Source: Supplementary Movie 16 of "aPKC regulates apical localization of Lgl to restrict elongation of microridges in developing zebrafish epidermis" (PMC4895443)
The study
The authors ask whether the cell polarity regulators aPKC and Lgl influence microridges, the actin-based protrusions on the apical surface of the periderm, the outermost layer of the epidermis. They film and stain developing embryos in which these regulators are reduced or increased.

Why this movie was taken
It tests the effect of reducing Lgl1. The embryo is an lgl1 morphant (injected with an antisense morpholino against lgl1). Clones of peridermal cells express LifeAct-TagRFP from a plasmid, which labels F-actin (shown in greyscale, brighter where there is more F-actin); the bright structures are microridges. Live confocal imaging of the anaesthetised embryo, 63x objective. Single panel: a 100 x 75 pixel area cropped from Supplementary Movie 15 and enlarged 3.2 times, so only a small area is seen. One frame per 12 min, from 23 to 30 hours post fertilization, 36 frames. No clock or scale bar is visible in the first and last frames. A matching wild-type crop is a separate movie (Supplementary Movie 14).

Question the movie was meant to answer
How do the shape, size and arrangement of microridges behave over this period when Lgl1 is reduced?

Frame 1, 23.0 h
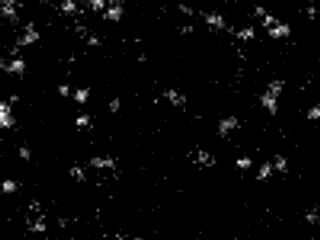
The periderm is the flat outer cell layer of the embryonic epidermis, and its apical surface is patterned by microridges, low folds of membrane held up by a branched F-actin network (PMC6704121). Ridges begin as small actin-filled protrusions called pegs, which coalesce with the help of the Arp2/3 complex and cortical myosin contraction, and then elongate into stable ridges (PMC7535935). Ridge length therefore depends on the balance between assembly, fusion, breakage and loss.

aPKC and Lgl usually oppose each other in epithelia: apical aPKC phosphorylates Lgl and drives it off the apical cortex. In periderm, aPKC is reported to restrict ridge elongation by controlling the apical levels of Lgl and myosin II (PMC6704121), so lowering Lgl1 should shorten ridges if apical Lgl promotes their growth.

At 23 h the apical actin is in an early, punctate state. LifeAct marks scattered, separate structures, mostly compact dots with a few short, irregular clusters that may be neighbouring protrusions touching or joining. Their uneven brightness probably reflects different amounts of F-actin, and wide stretches of surface between them have little detectable signal. No long ridges are present. The matched wild-type crop already has rods and a long beaded strand at this age, but the cell next to it carries only sparse dots and short rods. Neighbouring cells evidently differ in stage, so one sparse morphant cell does not by itself show a defect.

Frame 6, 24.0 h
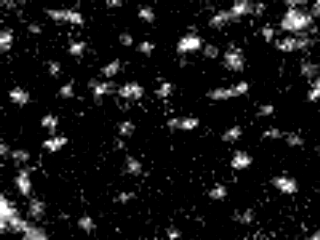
The periderm's apical surface now carries more F-actin structures, and many are brighter and chunkier than at 23 h. This fits continued nucleation of actin protrusions, with branched filaments probably added to existing ones. The increase is clearest around 23.6 h, when dots fill much of the previously bare surface. Total LifeAct signal in this patch more than doubles over the hour, while in two neighbouring cells of the parent movie it rises about 1.4-fold. Focus or imaging could therefore explain part of the brightening, but most of it belongs to this cell, through more F-actin or more reporter.

A few structures are now short rods about two or three dots long, some visibly beaded, as if neighbouring protrusions were joining end to end. Similar rods appeared earlier in the hour, but none can be followed confidently from one time point to the next. The pattern rearranges within 12 min although the surrounding cell junctions shift by less than a protrusion's width, so protrusions are probably turning over or moving across the cell surface.

With Lgl1 reduced, actin assembly is clearly still possible, but stable elongation is not yet evident. Most structures remain separate, and whether rods persist is the next test.

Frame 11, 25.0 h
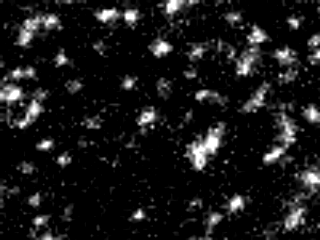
The apical actin is still mostly punctate, but by the end of this hour some protrusions are grouped into larger assemblies. At 24.8 h several dots form a loose, uneven chain. At 25.0 h there is a curved, beaded string, a short oblique rod and one bright, chunky cluster several dots across, while wide gaps elsewhere hold only isolated dots. This fits neighbouring protrusions coming together, perhaps drawn in by cortical contraction, with actin filling the gaps between them. New actin assembly within a patch would look similar, and no fusion can be followed directly.

The rods seen at 24.0 h cannot be traced onward. The cell's junctions move only a fraction of a protrusion's width between time points, so the rapid change in pattern comes mainly from turnover or movement of the protrusions themselves rather than from tissue drift. In wild-type periderm at 21 h, filmed every 30 s (Supplementary Movie 10), the pattern also fades steadily and is nearly lost after about 20 min, so a 12 min interval catches only traces of continuity in any genotype.

The larger assemblies appear only at the last time points, so their stability is untested. Reduced Lgl1 evidently still permits clustering and short elongation.

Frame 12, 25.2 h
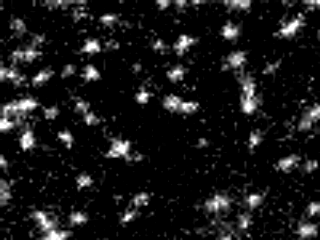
The apical actin is still rearranging faster than it is building lasting ridges. The 25.0 h note left the stability of the larger assemblies open, and 12 min later neither the chunky cluster nor the curved, beaded string can be recognised in place. The surrounding junctions have moved by less than half a protrusion's width, so tissue drift has not carried them away. They have broken up, lost F-actin or changed shape beyond recognition.

Elongated structures have not disappeared from the surface. One short rod consists of two bright lobes in contact, and a longer, uneven column has a bright end and a weakly labelled stretch leading toward a separate dot. That faint link is probably sparse F-actin between neighbouring protrusions, but a single time point cannot tell whether they are joining or coming apart.

Most protrusions remain separate dots. With Lgl1 reduced, short assemblies still form at this age, but none has yet been shown to persist and lengthen.

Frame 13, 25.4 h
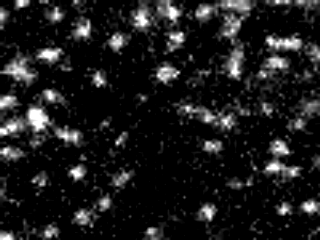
The periderm keeps reorganising its apical actin without a clear net gain in ridge length. The two-lobed rod and the long, uneven column seen at 25.2 h are no longer recognisable in place. A shorter column and several compact clusters lie nearby and could be their remnants. The cell's junctions moved by less than half a protrusion's width, so drift does not explain the change.

Short assemblies appear at other sites: a beaded rod, a touching pair, and a loose chain of about three protrusions linked by weak LifeAct signal. The sparse actin in those links fits protrusions being bridged before they consolidate, though a chain coming apart would look the same.

Dots still predominate and their number hardly changes, but total LifeAct signal rises by roughly a sixth, while neighbouring cells stay level. F-actin, or the reporter in this cell, is therefore increasing mostly in existing or replaced protrusions rather than by adding many more. With Lgl1 reduced, short assemblies keep forming, but lasting elongation is still not evident.

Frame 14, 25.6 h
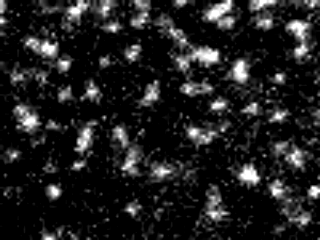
The periderm is still replacing or repositioning its short actin assemblies rather than extending them, while the F-actin signal on this cell keeps climbing. The beaded rod and three-part chain seen at 25.4 h are no longer recognisable. The cell's junctions barely moved, so local turnover or independent movement of protrusions accounts for the change.

Grouped protrusions are now spread more widely across the surface. Several short rods and touching pairs lie among the dots, a broken column of two segments occupies a formerly sparse stretch, and one thick, bright cluster has a weakly labelled tail leading away from it. Actin-poor links of this kind could be bridges filling in or contacts dissolving.

LifeAct signal is up by about a third since 25.2 h, while neighbouring cells have stayed level or dimmed slightly. The faint signal between protrusions rises too, so more reporter could contribute to this cell-specific gain. The compact, bright bodies probably contain densely packed F-actin, but they remain short. With Lgl1 reduced, local actin accumulation and pairing continue without sustained ridge growth.

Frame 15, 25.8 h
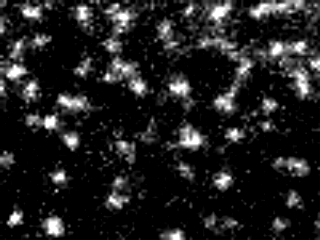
The periderm now shows its longest connected apical actin structure so far: a thin, curved strand several dots long that bends around a nearly bare patch of surface and ends in a brighter cluster. At 25.6 h this area held separate, compact protrusions. They may have been linked by new, sparse F-actin, consistent with ridge assembly by bridging, but no individual protrusion can be followed into the strand.

Its weak, uneven LifeAct signal suggests less F-actin than in the neighbouring compact bodies, so it is probably not a consolidated ridge. It lies on the cell's own apical surface, inside the junctions, so it is not a cell border drifting into view. A second elongated, beaded band nearby was partly present at 25.6 h and now appears longer.

Elsewhere, separate dots and touching pairs still dominate. With Lgl1 reduced, protrusions can apparently connect over longer distances, but locally; the strand must persist and brighten to count as ridge growth.

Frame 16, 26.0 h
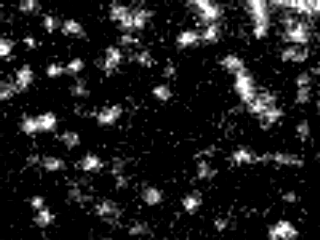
The periderm now has a thicker, brighter elongated actin structure, the most ridge-like so far. It is several dots long, with a dense middle and a looser, forked end, as if smaller protrusions were joining there or not yet packed in. The thin, curved strand of 25.8 h is no longer recognisable, but the rod lies across part of the same site. The strand's actin may have consolidated into it. The rod slants the opposite way, so reorientation or fresh assembly from neighbouring protrusions is equally possible; the cell's junctions have not measurably moved, which rules out tissue drift.

Nearby, another short column has appeared, and farther off a compact protrusion is joined by a weak, thin link to a faint band, again consistent with sparse bridging. Away from these sites, the apical surface still carries mainly dots and pairs, several of them dim, around a wide actin-poor stretch.

With Lgl1 reduced, F-actin can evidently build up in an elongated assembly, not only in compact clusters, but growth is patchy and this rod's persistence is untested.

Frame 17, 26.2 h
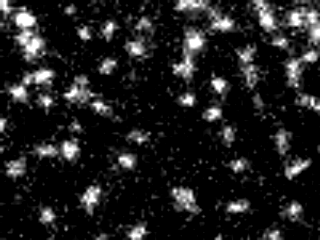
The periderm has not kept its most ridge-like structure intact: the thick rod of 26.0 h is gone as a unit. At its site there are now several separate, compact protrusions and a dim, uneven column. This fits the rod losing F-actin and partly breaking up where its actin was loosely packed, with the column as a possible remnant, although no fragment can be traced with certainty. The cell's junctions moved by less than half a protrusion's width, so drift did not carry the rod away.

The weakly linked band has gone as well, which suggests that such sparse bridges do not reliably consolidate. Short assemblies appear elsewhere, including a two-lobed column, a compact rod and a cluster of bright bodies in a previously sparser area.

F-actin is therefore probably being redistributed among protrusions rather than lost overall, since total signal does not fall. With Lgl1 reduced, joining looks reversible so far: long assemblies give way to short ones, which remain as numerous as at 26.0 h among the dots.

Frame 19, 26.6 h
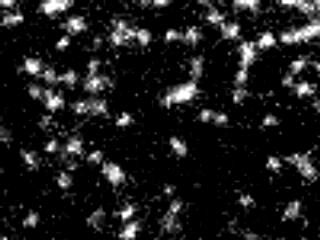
The periderm joins protrusions in place and keeps one elongated assembly going. From 26.2 to 26.4 h the actin pattern is better preserved than in any other interval of the movie, and the junctions do not measurably move. Two separate compact bodies with an empty gap between them at 26.2 h are replaced by one thin, uneven rod spanning the same gap at 26.4 h. This is the clearest candidate so far for fusion by bridging. By 26.6 h a thicker, brighter rod sits close by but slants the other way, so it may be the same actin reinforced and reoriented, or a new assembly.

The dim column of 26.2 h also keeps its site. It is a broader, diffuse patch at 26.4 h and a narrower, beaded column at 26.6 h, consistent with loose actin and small protrusions condensing into a chain.

The longest feature is a bright, nearly straight band running out of view. It lies inside the cell's junction, near the point where three cells meet, so it belongs to the peripheral apical surface rather than being the border itself.

Elsewhere, a region that held few compact bodies at 26.4 h now carries many dimmer, loosely grouped protrusions, probably through new nucleation. With Lgl1 reduced, longer assemblies recur, and one site has now carried a column for 24 min.

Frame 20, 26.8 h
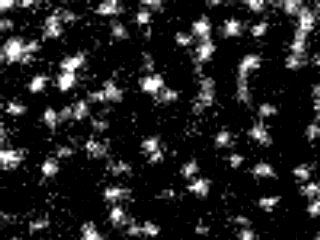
The periderm still assembles elongated actin structures, and although most do not keep their form for 12 min, one site appears to hold. The thick rod of 26.6 h is gone. A shorter, chunky body with a dimmer neighbour lies nearby and could be its remnant.

The best candidate for persistence is the beaded column: a hooked, more continuous strand now occupies nearly the same place and orientation, as if weak F-actin had filled the gaps between protrusions. A new chain of bright and dim bodies lies beside it, about two protrusion widths away. The cell's junctions moved far less than that, so the hooked strand is the more likely continuation of the column.

The straight peripheral band has given way to a steeper, beaded column. Elsewhere, a loose group of protrusions has been replaced by a few bright, compact bodies and a dim oblique chain, probably through uneven actin redistribution. With Lgl1 reduced, elongated assemblies are about as common as at 26.2 h, so the surface is renewing its short chains rather than accumulating them, and consolidation still lags.

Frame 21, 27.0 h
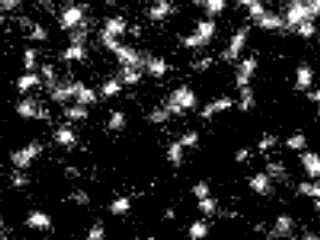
The periderm is again drawing apical F-actin into elongated structures, now at several sites at once. The clearest is an oblique, beaded strand several protrusions long, in a stretch that held only scattered, mostly dim bodies at 26.8 h. Its nearly continuous signal fits neighbouring protrusions linked by new actin. Shorter rods, one of them bent, have also appeared where compact bodies or bare surface lay before.

The hooked strand has given way to a broken column at nearly the same place and orientation, and the surrounding junctions have shifted by less than a fifth of a protrusion's width. The strand has probably fragmented while its actin stayed aligned. Replacement by neighbours at the same site is still possible, but this site has now carried an elongated assembly at every time point since 26.2 h.

Meanwhile, a region below these structures has lost several protrusions and become actin-poor, so assembly is locally uneven. With Lgl1 reduced, connected stretches are longer than at 26.2 h, yet most assemblies remain short and beaded.

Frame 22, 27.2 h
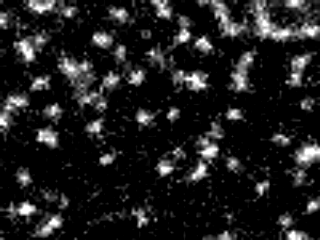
The periderm has lost much of its recent elongation in one area while joining actin in another. The oblique, beaded strand of 27.0 h is gone, and separate compact protrusions occupy its neighbourhood. Several remain bright, so the links may have come apart without all the F-actin disassembling, although dots cannot be matched individually to the strand. The bent rod is also no longer recognisable, and a loose group of bodies lies nearby. None of this is drift, because the cell's junctions did not measurably move.

Near the edge of view, separate clusters have given way to a long, angled, nearly continuous band, consistent with sparse bridges filling with actin. It lies inside the junction on the cell's peripheral surface, so it is not the border. The broken column now looks like a shorter, better-connected rod at its old site, making it a likely survivor.

Elsewhere, a broad, weakly labelled patch joins brighter bodies without forming a defined ridge. With Lgl1 reduced, joining and separation still coexist, so the wider elongation seen at 27.0 h was not a steady advance.

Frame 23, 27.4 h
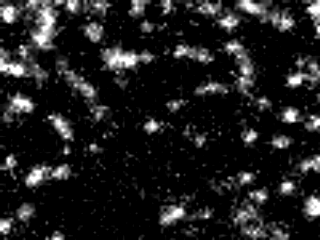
The periderm has again gathered apical F-actin into elongated structures, at more sites than at 27.2 h. The broad, weakly labelled patch has given way to a narrower, oblique, beaded chain at nearly the same place, consistent with loose actin and small protrusions condensing into a line, as suspected at 26.6 h. Nearby, three short rods lie where mostly separate bodies or bare surface had been.

The short rod proposed as a survivor now has a longer, curved strand at its site. It may have extended by taking in neighbouring protrusions. Its changing outline prevents certain identity, but an elongated assembly has stood here at every time point since 26.2 h, longer than chance overlap of short-lived rods would readily explain. The long, angled band is no longer recognisable and the junctions barely moved, so it was unstable.

Several bodies in the middle of the surface have disappeared, enlarging an actin-poor area, so actin is probably being redistributed locally. With Lgl1 reduced, elongation has rebounded, but the new chains are still uneven and unconsolidated.

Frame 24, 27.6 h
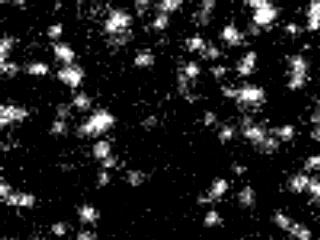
The periderm has shifted back from chains toward compact actin bodies, so the rebound at 27.4 h was brief. The oblique, beaded chain is gone. Along roughly the same line lie separate protrusions, two of them brighter than the chain was, as if its loose F-actin had drawn into fewer, denser bodies while the links thinned. Replacement by other protrusions would look similar.

The curved strand, the proposed survivor, has also lost its continuity: an upright body and a thick cluster with a weak tail now lie near its site, and mostly dots replace the short rods beside it. Its site therefore held an elongated assembly for at least 72 min, from 26.2 to 27.4 h, before breaking up. Meanwhile a thick, bright rod occupies a place that held only a dim body, so actin still accumulates locally.

The cell's junctions shift by about half a protrusion's width, and the central actin-poor area stays broadly in place, so drift is too small to cause these changes. With Lgl1 reduced, F-actin still packs into bright bodies, but end-to-end connections remain the unstable step.

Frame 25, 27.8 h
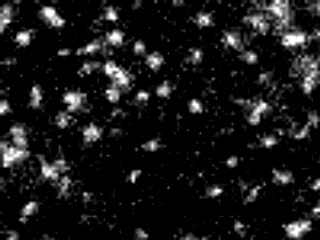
The periderm continues the shift toward separate actin bodies, and its brightest rod has not lasted. Where that thick rod lay at 27.6 h there is now only a rounded, smaller body, so much of the rod's F-actin has probably disassembled or dispersed; the junctions moved by only about half a protrusion's width. This weakens the idea that dense actin packing alone stabilises a ridge: a bright rod can be as short-lived as a loosely linked chain.

Several compact bodies now occupy the sparse surface above the central actin-poor area, and a few small ones lie within that area, probably through new nucleation or movement from nearby. Grouping continues locally, with an oblique touching pair, irregular clusters to one side, and broad, weakly labelled patches on the opposite side that could be loose actin not yet condensed.

With Lgl1 reduced, protrusions still form and cluster, but nearly five hours in, most remain unjoined, and elongated bodies are at their fewest since the first hour.

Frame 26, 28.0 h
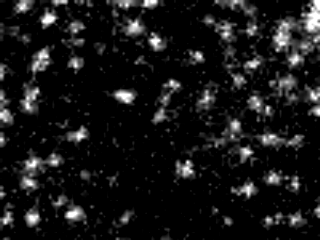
The periderm is still redistributing its apical actin without lengthening the ridges. The oblique touching pair of 27.8 h and most of the compact bodies around it are gone, leaving one short, bright rod beside a broad, nearly bare stretch. Meanwhile protrusions occupy the former central actin-poor area, including an isolated bright body and a bent, beaded chain along its upper margin. The cell's junctions hardly moved, so the tissue did not carry the gap away. Local loss in one place and new nucleation, or movement of protrusions across the cell surface, in another best explain the exchange.

Linking has resumed on a small scale: a horizontal, two-part column and thin, weak LifeAct connections between neighbouring clusters fit sparse actin bridging, or contacts being pulled apart. With Lgl1 reduced, protrusions still group, but the connections remain short and uneven, and most bodies stay separate at 28 h.

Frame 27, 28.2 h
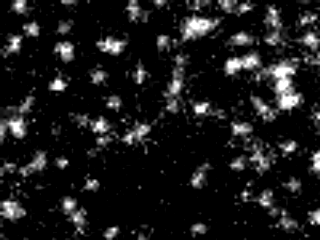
The periderm now has its heaviest grouping of apical F-actin for some time. Three dense bodies touch end to end in a thick column where mostly dim, separate protrusions lay at 28.0 h, with a bright touching pair beside it. Protrusions have probably converged or gained actin here. A comparably bright cluster sat at the nearby edge of view 12 min ago, but it was several protrusion widths away and the cell's junctions moved by less than half of one, so tissue drift did not bring it in. The column's pinched outline suggests contact between packed bodies rather than a smooth, consolidated ridge.

The bent chain at 28.0 h has a longer, straighter, beaded column close to its site, a plausible case of extension by adding neighbours, though its identity is uncertain. The short bright rod is gone, and several separate bodies occupy the nearly bare stretch beside it.

With Lgl1 reduced, protrusions can still join into sizeable assemblies, so the separation seen since 27.6 h was not a lasting loss of that ability. Most remain isolated, and this column's stability is untested.

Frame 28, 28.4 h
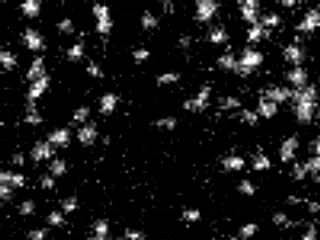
The periderm has not held its heaviest actin assembly: the thick three-part column of 28.2 h has come apart or moved within 12 min. Dimmer, irregular bodies with gaps between them lie near its site, and a broad, less bright column sits farther toward the edge of view. That column could be the displaced remnant. The touching pair beside the original has a plausible match almost in place, now one bright body with a weaker neighbour, so uniform drift does not easily explain both. Local loss or spreading of F-actin is therefore likely, although a change in focus could also dim the dense bodies.

The straight, beaded column is also gone, leaving a few short bodies, and the actin-poor area beneath it is wider. On the opposite side, protrusions now line up in a beaded column and a loose oblique chain, where separate bodies mostly lay before.

With Lgl1 reduced, even large, dense assemblies appear short-lived, while alignment restarts elsewhere.

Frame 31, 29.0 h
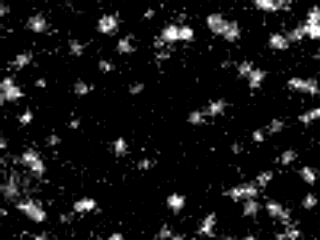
The periderm concentrates apical F-actin into one unusually strong rod, but it does not spread this elongation across the surface. The aligned columns of 28.4 h had already given way to pairs and short rods by 28.6 h, when a thick, bright oblique rod appeared near the earlier dense bodies. At 28.8 h a longer rod with a similar slant lies about two protrusion widths away, and by 29.0 h a bright band reaches the nearby edge of view. The cell's junctions did not measurably move between these times. If this is one assembly, it is gaining actin and travelling across the cell surface toward the periphery; otherwise similar rods formed and replaced one another.

Most other protrusions are separate at 28.8 h, then several touching pairs and a loose, beaded cluster appear by 29.0 h, consistent with renewed bridging. A central actin-poor area persists throughout, so little net assembly occurs there. With Lgl1 reduced, occasional strong rods still form, while most protrusions remain short or isolated.

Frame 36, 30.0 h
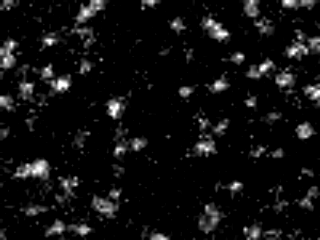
The periderm ends the period with its apical actin still mostly in separate protrusions and short clusters, so seven hours of assembly have given no lasting gain in ridge length. The strong rod of 29.0 h cannot be followed past that time. Protrusions hold their places better than before, however: in every interval from 29.2 h the pattern overlaps with the previous one more than chance predicts. A thin, beaded column lies at almost the same site at 29.2 and 29.4 h, and a two-lobed rod keeps its place and slant from 29.4 to 29.6 h. Both are then lost as units, so contacts can probably last about 12 min without consolidating.

A curved band and a thick rod appear at 29.8 h and are unrecognisable by 30.0 h. The surface is dimmer than at 27 h, but neighbouring cells and their junctions dim as well, so bleaching or focus may contribute. Nucleation and actin packing continue while stable joining fails. This fits Lgl1 supporting elongation downstream of aPKC, which is reported to restrict ridges by controlling apical Lgl (PMC6704121). The matched wild-type crop has clearly longer, curving strands at 30 h, but its cell divided about two hours earlier, and ridges re-form after cytokinesis (PMC4309568), so that contrast is not due to Lgl1 alone.

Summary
Periderm cells build microridges from small apical F-actin protrusions, which coalesce through Arp2/3 activity and cortical contraction and then elongate (PMC7535935).

In this lgl1 morphant the first stage proceeds. Sparse, dim LifeAct dots at 23.0 h become more numerous and brighter by 25.6 h. Neighbouring cells brighten only until about 24 h, so the later rise is specific to this cell, through more F-actin or reporter. Short rods and beaded chains appear from 24 h, most noticeably around 25.8–27.6 h. Most are gone within 12 min, but one site appears to carry an elongated, beaded assembly at every time point from 26.2 to 27.4 h, and two bodies are replaced by a rod bridging them between 26.2 and 26.4 h. By 27.8 h most protrusions are again compact and separate. A thick column at 28.2 h and strong rods around 28.6–29.0 h do not spread. At 30.0 h the surface carries dots and short clusters.

Tissue drift does not cause these changes, since the cell's junctions move by less than a protrusion's width per interval. Protrusions turn over or move on the cell surface. Sampling every 12 min is still too coarse to trace most fusions or breakages.

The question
With Lgl1 reduced, microridge precursors become brighter and chunkier between 23.0 and 25.6 h, yet remain mainly punctate. Connected stretches lengthen to a peak near 27 h and then shorten, and no long or parallel ridges form. This fits the reported role of aPKC in restricting elongation by controlling apical Lgl and myosin II (PMC6704121), with Lgl promoting ridge growth.

The wild-type crop (Supplementary Movie 14) supports this only in part. It already has rods and a long strand at 23 h, and its typical connected structure is about a third shorter in the morphant than in wild type at 23–24 and at 29–30 h. Around 26.6–27.6 h the two are similar. The wild-type cell also divides: its protrusions become sparse and dim near 27.8 h, a furrow cuts in at 28.2 h, and long strands form afterwards. Ridges are known to dissolve before cytokinesis and re-form during and after it (PMC4309568). Its undivided neighbour still shows mainly dots and short rods at 30 h. The contrast at 30 h therefore mixes Lgl1 loss with cell division, and more undivided cells plus rescue are needed.

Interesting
1. Chains form but seldom last, and one site may hold an assembly for 72 min without becoming a smooth ridge. Joining may be separable from stabilisation, with Lgl1 needed for the latter. Confidence is low to moderate: overlap of successive short-lived rods is unlikely to explain that site but is not excluded. Wild-type periderm at 21 h also loses most of its pattern within about 20 min, so turnover itself is not a morphant trait. Imaging every 10–30 s in morphant and wild type at the same age would measure fusion and breakage rates.

2. Apical actin signal rises until about 27 h and then falls by half. Neighbouring cells start dimming earlier, from about 24 h, and junctions fade too, so bleaching or focus probably accounts for part of the later fall, while the rise after 24 h is particular to this cell. Confidence that F-actin itself falls is low. A second reference fluorophore, whole-cell z-stacks and phalloidin staining of unimaged embryos would test it.

3. Many protrusions stay compact even when bright, as at 27.8 h, so packing actin does not guarantee lengthening. Bridging or contraction may be limiting. Myosin II is a good candidate, because aPKC is reported to control its apical level together with Lgl in this tissue (PMC6704121) and contraction helps pegs coalesce (PMC7535935). That it fails in this cell is a guess. Imaging apical myosin and restoring contractility in morphants would test it.

